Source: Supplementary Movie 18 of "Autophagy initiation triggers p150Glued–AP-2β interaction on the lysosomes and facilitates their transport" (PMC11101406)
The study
The authors use cultured rat neurons, Rat2 rat fibroblasts and HEK293T cells to ask whether and how inhibiting the kinase complex mTORC1, for example with rapamycin, affects the association of the dynactin subunit p150Glued with the endocytic adaptor AP-2. Because p150Glued is a microtubule plus-end protein whose targeting there depends on CLIP-170, itself an mTOR substrate, they also examine CLIP-170 and microtubule dynamics.

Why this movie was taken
It is the rapamycin-treated member of a pair; Movie 17 is presumably the untreated or vehicle control. Rat2 fibroblasts overexpress CLIP-170-GFP (green), which marks growing microtubule plus ends. Rapamycin was generally used at 100 nM for 2 h before imaging. Live fluorescence imaging, probably spinning-disc confocal; single panel, one channel. The frame interval, total duration and scale bar length are not given in the available text, and no clock is printed.

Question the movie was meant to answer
How does CLIP-170-GFP behave at microtubule plus ends in a cell treated with rapamycin?

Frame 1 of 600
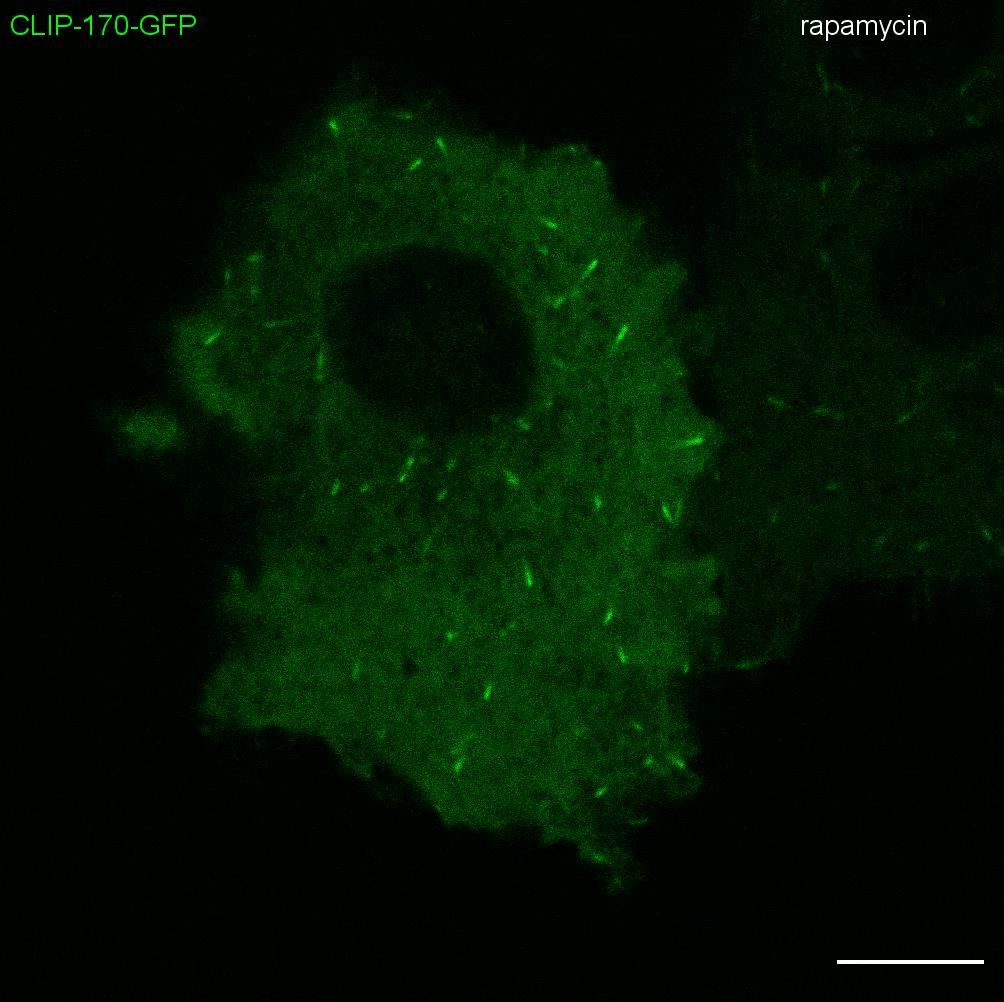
Microtubules in this Rat2 fibroblast are growing at many plus ends, and CLIP-170-GFP marks those ends as short, separate comets while the rest of each microtubule stays unlabelled. In other work, CLIP-170 binds EB1 and tyrosinated tubulin at a freshly built end through its CAP-Gly domains, exchanges rapidly, and is lost as the lattice ages. A comet therefore reports ongoing growth and should vanish when growth stops. CLIP-170's tail recruits p150Glued, and phosphorylation can fold the protein into a closed, weaker-binding form. Because mTOR is one of its kinases, rapamycin could alter how much CLIP-170 loads or how the ends grow.

The drug is presumably already acting, and CLIP-170 is clearly still on plus ends, with comets around the nucleus and out to the cell margin. Several taper from a bright tip, as near the edge facing the neighbouring cell, suggesting outward growth that motion must confirm. A large soluble pool fills the cytoplasm but is largely excluded from the nucleus. Despite overexpression, CLIP-170 does not coat long lattices or bundle microtubules. The dimmer neighbour, probably expressing less, also has comets. Whether rapamycin changed comet number, length or speed requires the control movie.

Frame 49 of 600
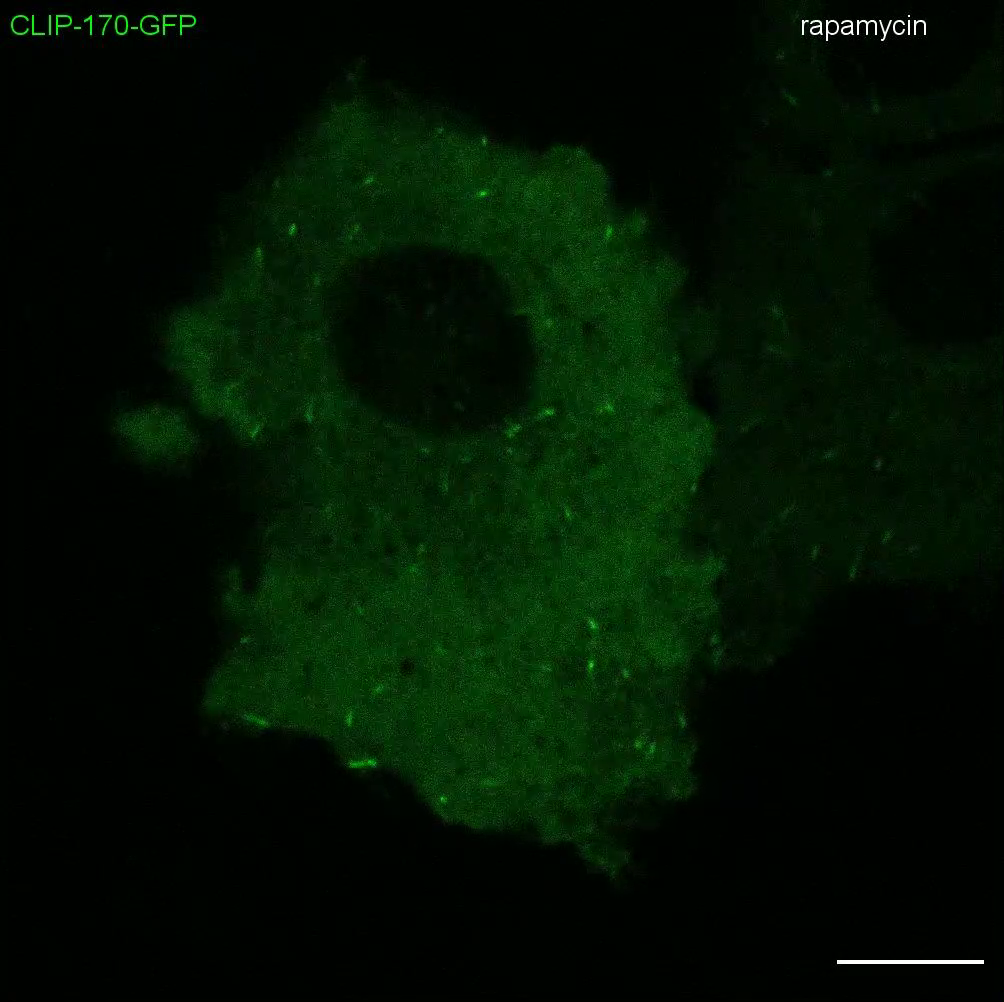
The microtubules are still growing under rapamycin, and their plus ends carry CLIP-170-GFP forward. Ends heading away from the nucleus outnumber ends heading toward it by more than three to one, as expected if most minus ends lie near the nucleus; one in the lower half can be followed step by step toward the lower margin. Growth is not purely outward, though, because a few ends just below the nucleus advance toward it, and faint ends also move across the nuclear outline, so some microtubules run over or under the nucleus. Other comets fade after short runs, as expected if those ends pause, switch to shrinkage or leave the focal plane, and new ones appear elsewhere, including on the side facing the neighbouring cell, where the first bright comets are replaced in similar number. At the lower margin, a bright comet slides along the cell edge, so that microtubule is growing parallel to the cortex; the moment it turned is not clear, and deflection is probable but not seen.

Many comets are shorter and fainter than at the start and somewhat fewer are visible, although the soluble pool is almost unchanged. Shorter comets could mean slower growth or less CLIP-170 loading, but a focus shift is also possible. Because rapamycin was presumably present from the start, this drift cannot be credited to the drug.

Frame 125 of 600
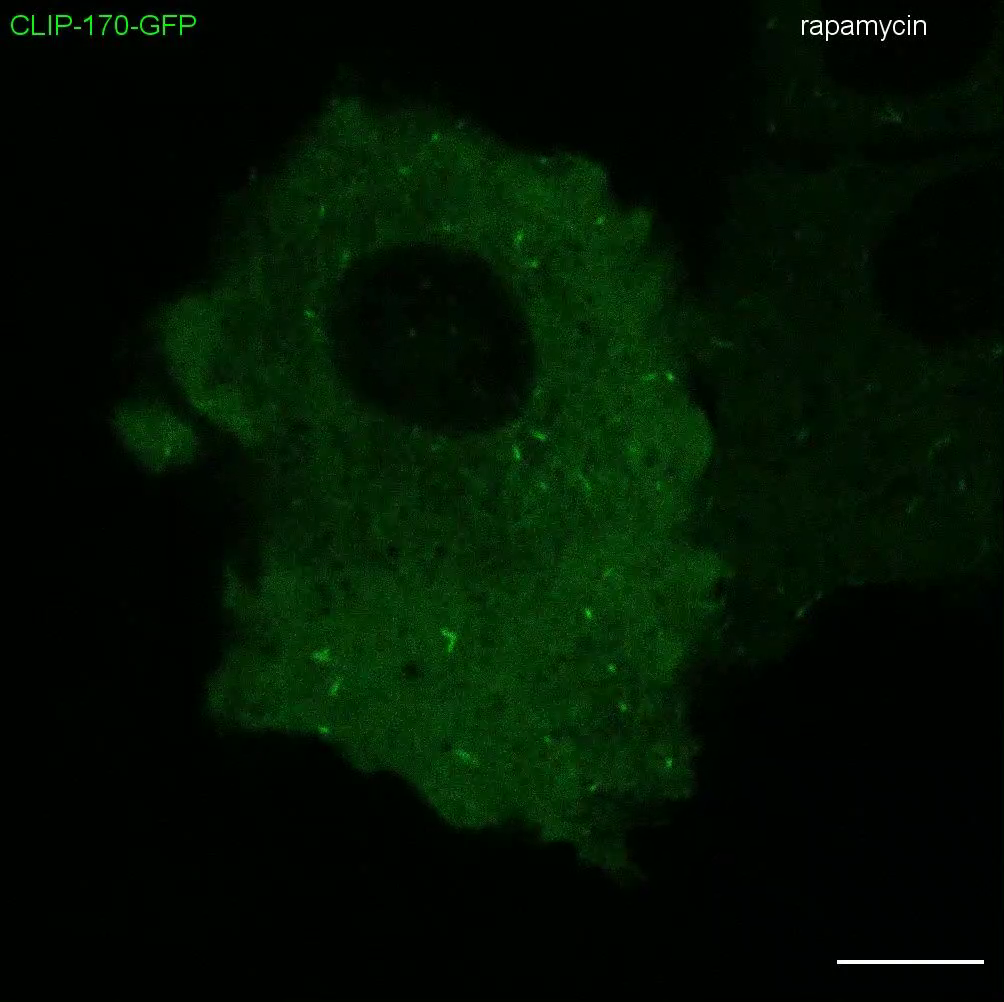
Plus-end growth keeps renewing itself under rapamycin: comets are lost and replaced throughout the cell, while the soluble CLIP-170-GFP pool and cell outline barely change. The region just below the nucleus, on the side facing the neighbour, repeatedly carries a cluster of comets pointing in several directions, and across the cell most ends that can be followed now head away from the nucleus. This is probably near a centrosomal or Golgi nucleation site, but without a marker these could also be microtubules passing through. A second group, several lying roughly parallel, forms in the lower part of the cell near the same side and then thins out, so local comet number fluctuates strongly.

Two ends run along the lower margin and stay pressed to the edge before disappearing, so the cortex probably guides them once they lie against it. In the lower half, a bright V is probably two comets meeting or crossing rather than one bent tip, because two ends approach that spot from different sides.

Elongated, bright comets briefly returned beside the nucleus during this interval, so shortening is not irreversible. Even so, the typical comet ends the interval slightly shorter than it began and fewer are visible, so a slow decline runs beneath the fluctuation.

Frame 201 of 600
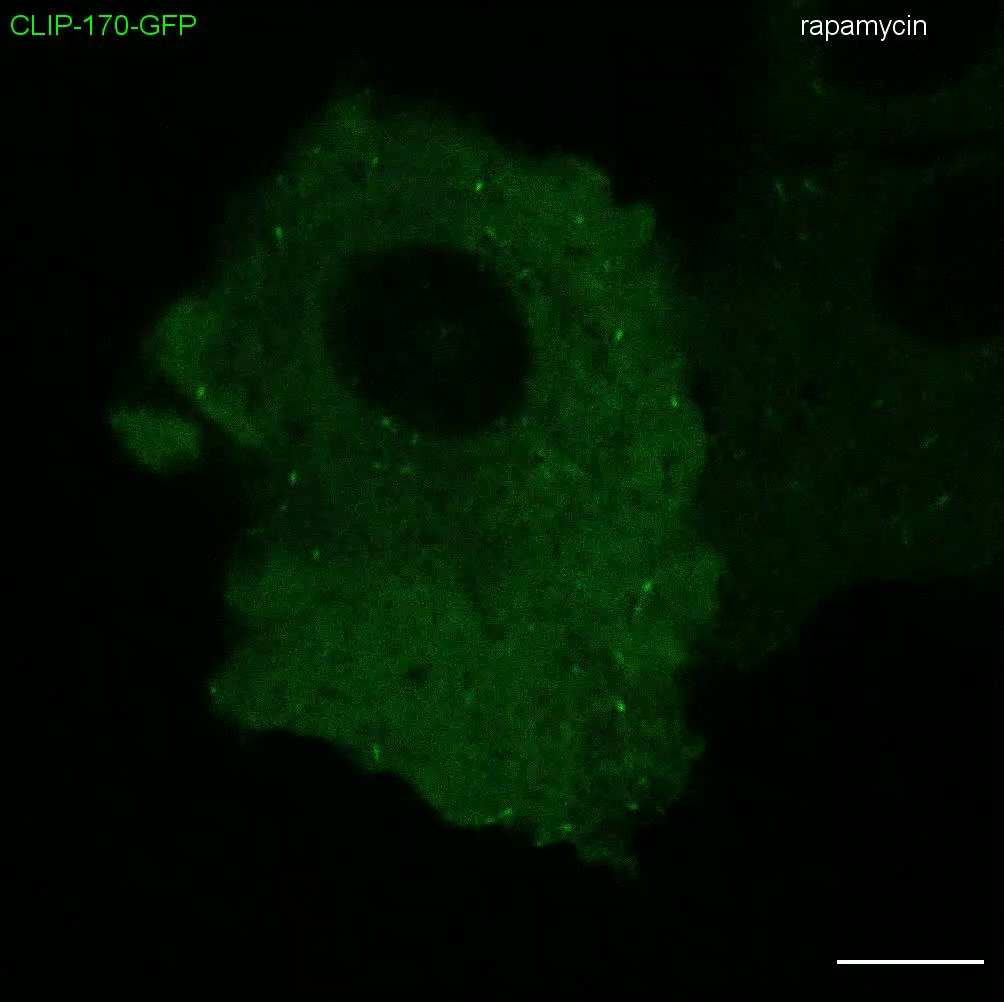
Plus ends keep growing and turning over under rapamycin, and the places where they are visible have changed. A cluster of roughly parallel comets builds up just below the nucleus, more comets then appear in the lower part of the cell on the side facing the neighbour, and now the perinuclear group has thinned while several comets sit at the lower margin and others have returned in the upper cytoplasm. One batch of microtubules growing outward cannot explain this: an end moving at the usual pace here would cover only about one-sixth of the distance from the nucleus to the lower margin in this interval. The comets at the edge are therefore different ends that began growing, or were rescued, nearer the edge. The total in the cell stays nearly level, as expected if each region starts and loses ends independently.

The earlier V resolves: a single comet continues from it toward the lower margin, then disappears, which supports two ends crossing. Near the neighbour-facing edge, one comet has a bright tip and a long fading tail, the gradient expected when CLIP-170 leaves ageing lattice. Some comets again lie along the lower edge, consistent with guidance by the cortex.

The middle of the lower region is now nearly comet-free although soluble CLIP-170-GFP remains there, so the pool is not locally depleted; fewer growing ends, or ends out of focus, are likelier.

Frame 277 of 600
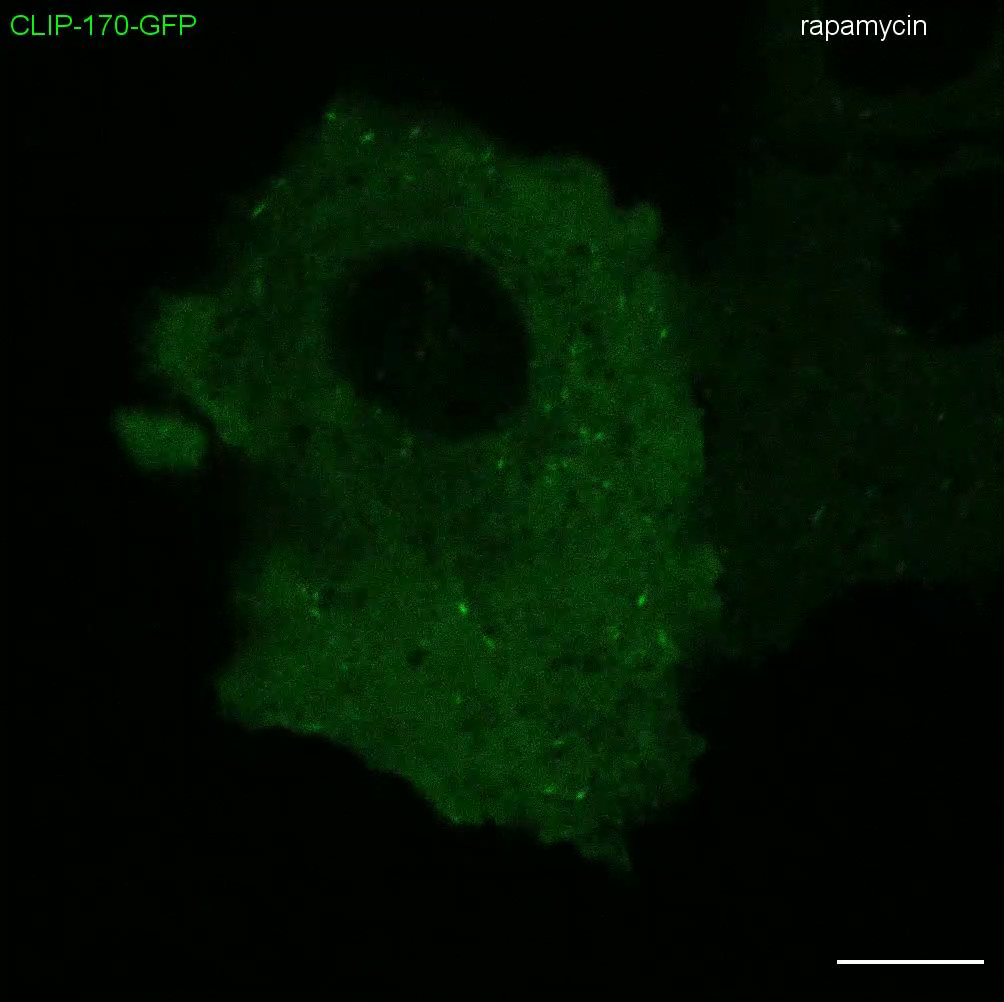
Microtubule growth continues under rapamycin, and the lower region that had emptied regains comets. Plus ends load CLIP-170 both below the nucleus and in the lower cytoplasm at nearly the same time, and the number across the cell hardly changes. This is local replacement, not a wave spreading from the nucleus, because ends move far too slowly to carry one across the cell in this interval. It also supports the view that the soluble CLIP-170 pool was not limiting.

In the middle of the lower region, two ends lie in tandem and advance at less than half the typical pace of moving ends in this cell, so they are probably slow-growing, although successive microtubules following the same track would look similar. Another end nearby moves toward the edge at an ordinary pace and then vanishes, so slow growth belongs to individual microtubules and not to the whole region. None of this can be assigned to rapamycin from this cell alone.

The perinuclear comets shorten from streaks to small dots, while several ends now reach the upper periphery. One lies along that edge, so possible cortical guidance is not confined to the lower margin.

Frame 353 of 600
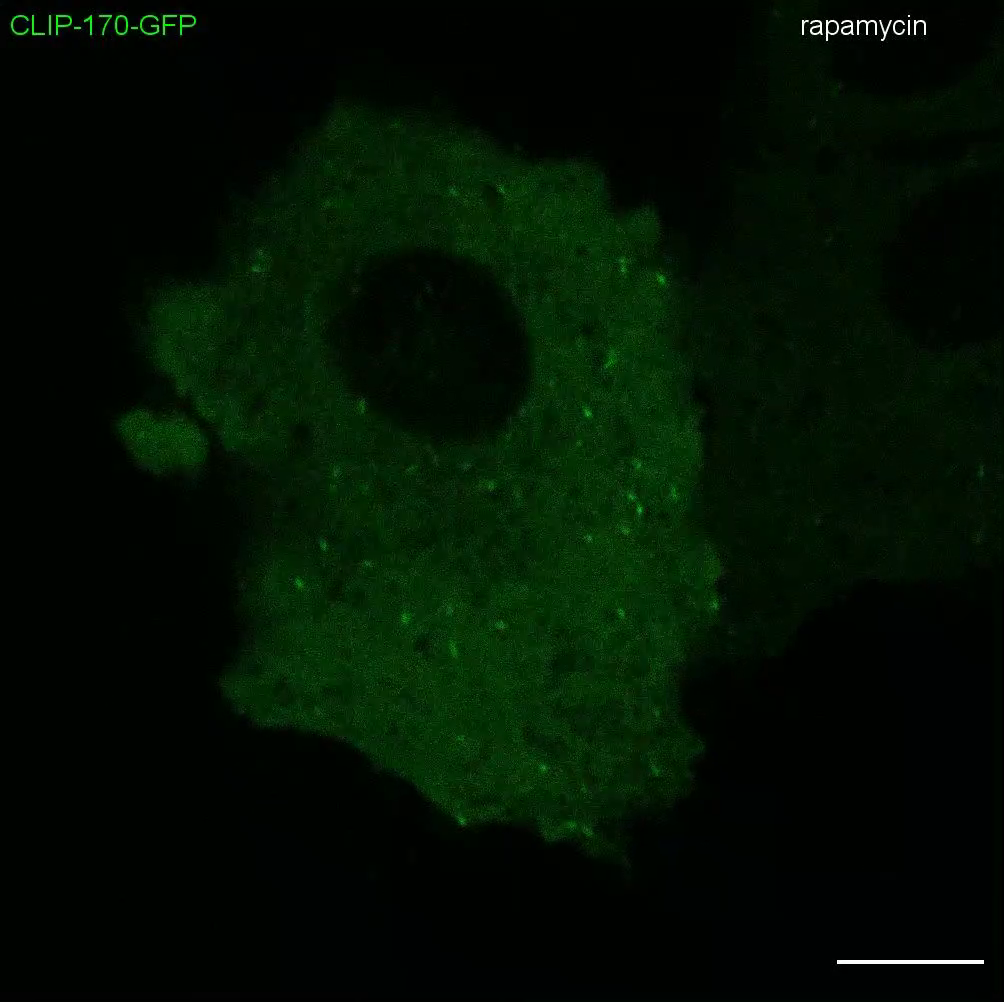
Microtubules keep growing under rapamycin at a nearly steady overall number, while the crowded places change. Ends cluster below the nucleus on the neighbour-facing side, thin out, then return there while short comets spread through the lower cytoplasm and reach the lower margin. The sparse phase is mild, and the neighbour's comets are also fewest around then, so a brief focus change could contribute. The outermost upper edge has lost most of its comets, although the cytoplasm between it and the nucleus keeps its share.

Both members of the tandem pair creep outward along the same line before fading, the leading one first, so for a while only the trailing streak is left. Slow growth followed by CLIP-170 loss fits this better than an end that simply stalled, and the common line is consistent with a shared track. Comets also reappear beside the same dark, GFP-excluding spot, probably a vesicle or vacuole; nothing shows they bind it. Close by, a later mark shifts from near the margin toward the nucleus, so not every microtubule in the lower cytoplasm points outward.

Most comets are now short dots, but bright ones persist and the soluble pool is only slightly dimmer, so CLIP-170 has not been lost from plus ends in general.

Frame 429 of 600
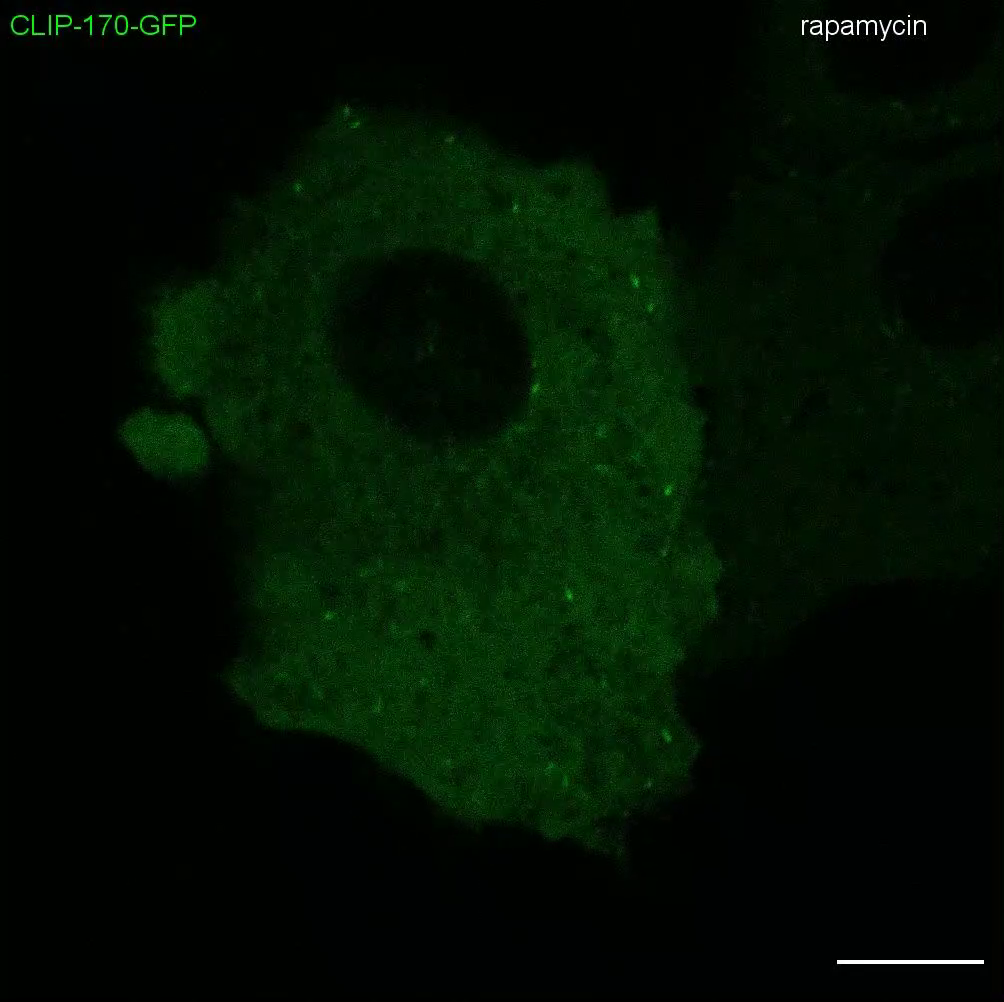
Microtubule growth under rapamycin stays high briefly and then falls sharply: the number of visible plus ends drops by nearly half, the strongest change so far, before only a slight recovery. Elongated comets first crowd below the nucleus and next give way to an arc of shorter ones beneath it and along the neighbour-facing side. That region then empties almost completely, and the lower margin also loses many of its ends. The arc consists of fresh ends, not the same microtubules carried outward, because ends advance only a short way in this time.

The upper cytoplasm is less affected. Bright streaks appear above the nucleus, one running roughly tangential to it, and several ends now sit at the upper periphery. Ends also recur along the neighbour-facing nuclear rim, probably because microtubules there are routed around the nucleus.

The soluble pool dims only slightly over the same interval, so bleaching cannot account for a drop of this size. The neighbour's comets decline too, but less, so a small focus change could explain part of it; fewer growing ends, or less CLIP-170 on them, could explain the rest. Because bright comets remain on some ends, the sparse phase does not reflect a general loss of end binding.

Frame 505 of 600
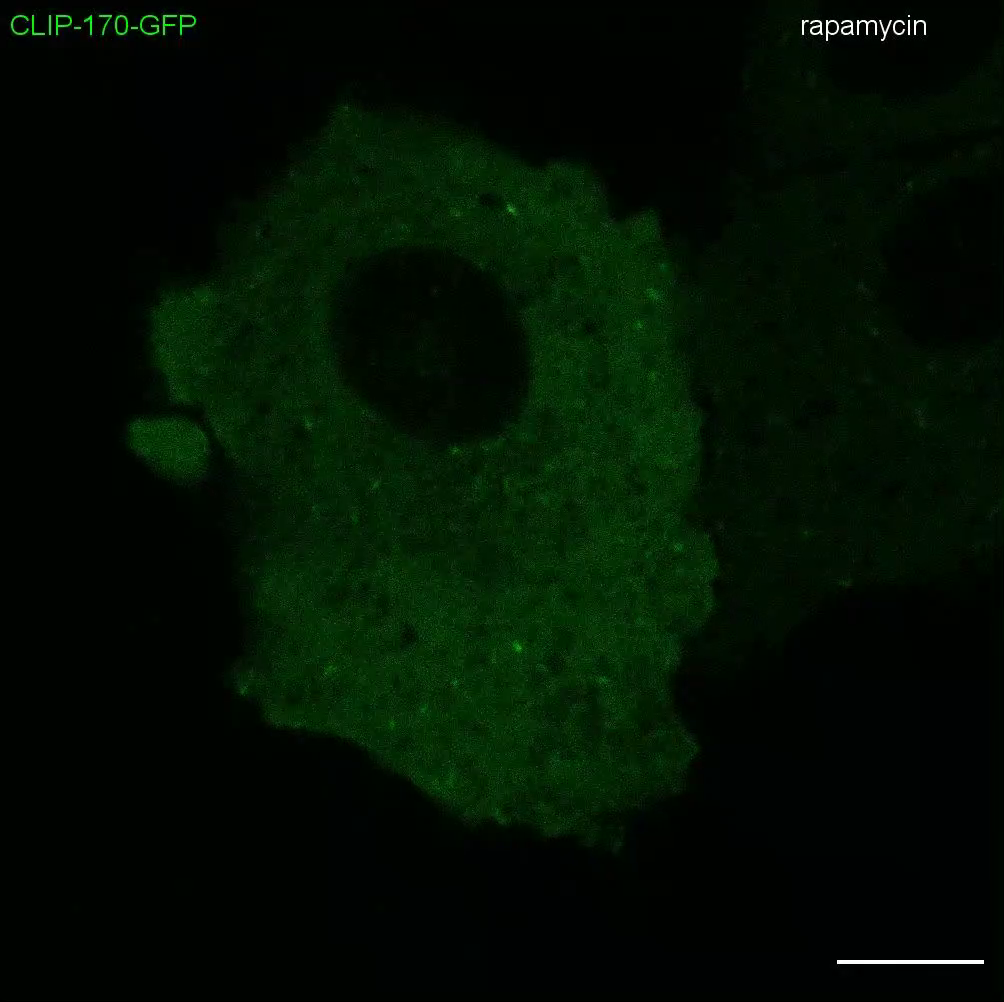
Microtubule growth under rapamycin continues at a low, nearly steady level: plus ends are renewed in one region after another, but the total changes little until it dips slightly at the end. Comets are most frequent along the neighbour-facing side at first. They then appear through the lower cytoplasm, including the side away from the neighbour, and several line up near the lower margin, while bright ends again cluster just below the nucleus before thinning.

The recurring perinuclear cluster keeps a local nucleation site plausible. Comets nevertheless return in several regions at nearly the same time, so they must be starting or restarting locally; this resembles independent starts and losses and gives no sign of synchronised growth.

The ends left now are mostly short dots, and the upper periphery has lost most of its comets. Comets are shorter and fainter relative to the cytoplasm around them than they were near the start, and fewer are visible. Uniform bleaching of the GFP would dim comet and cytoplasm together, so by itself it does not explain the lower contrast, but weaker signal also hides faint comets. Soluble CLIP-170-GFP still fills the cytoplasm and some ends stay bright, so this is not evidence that rapamycin strips CLIP-170 from plus ends.

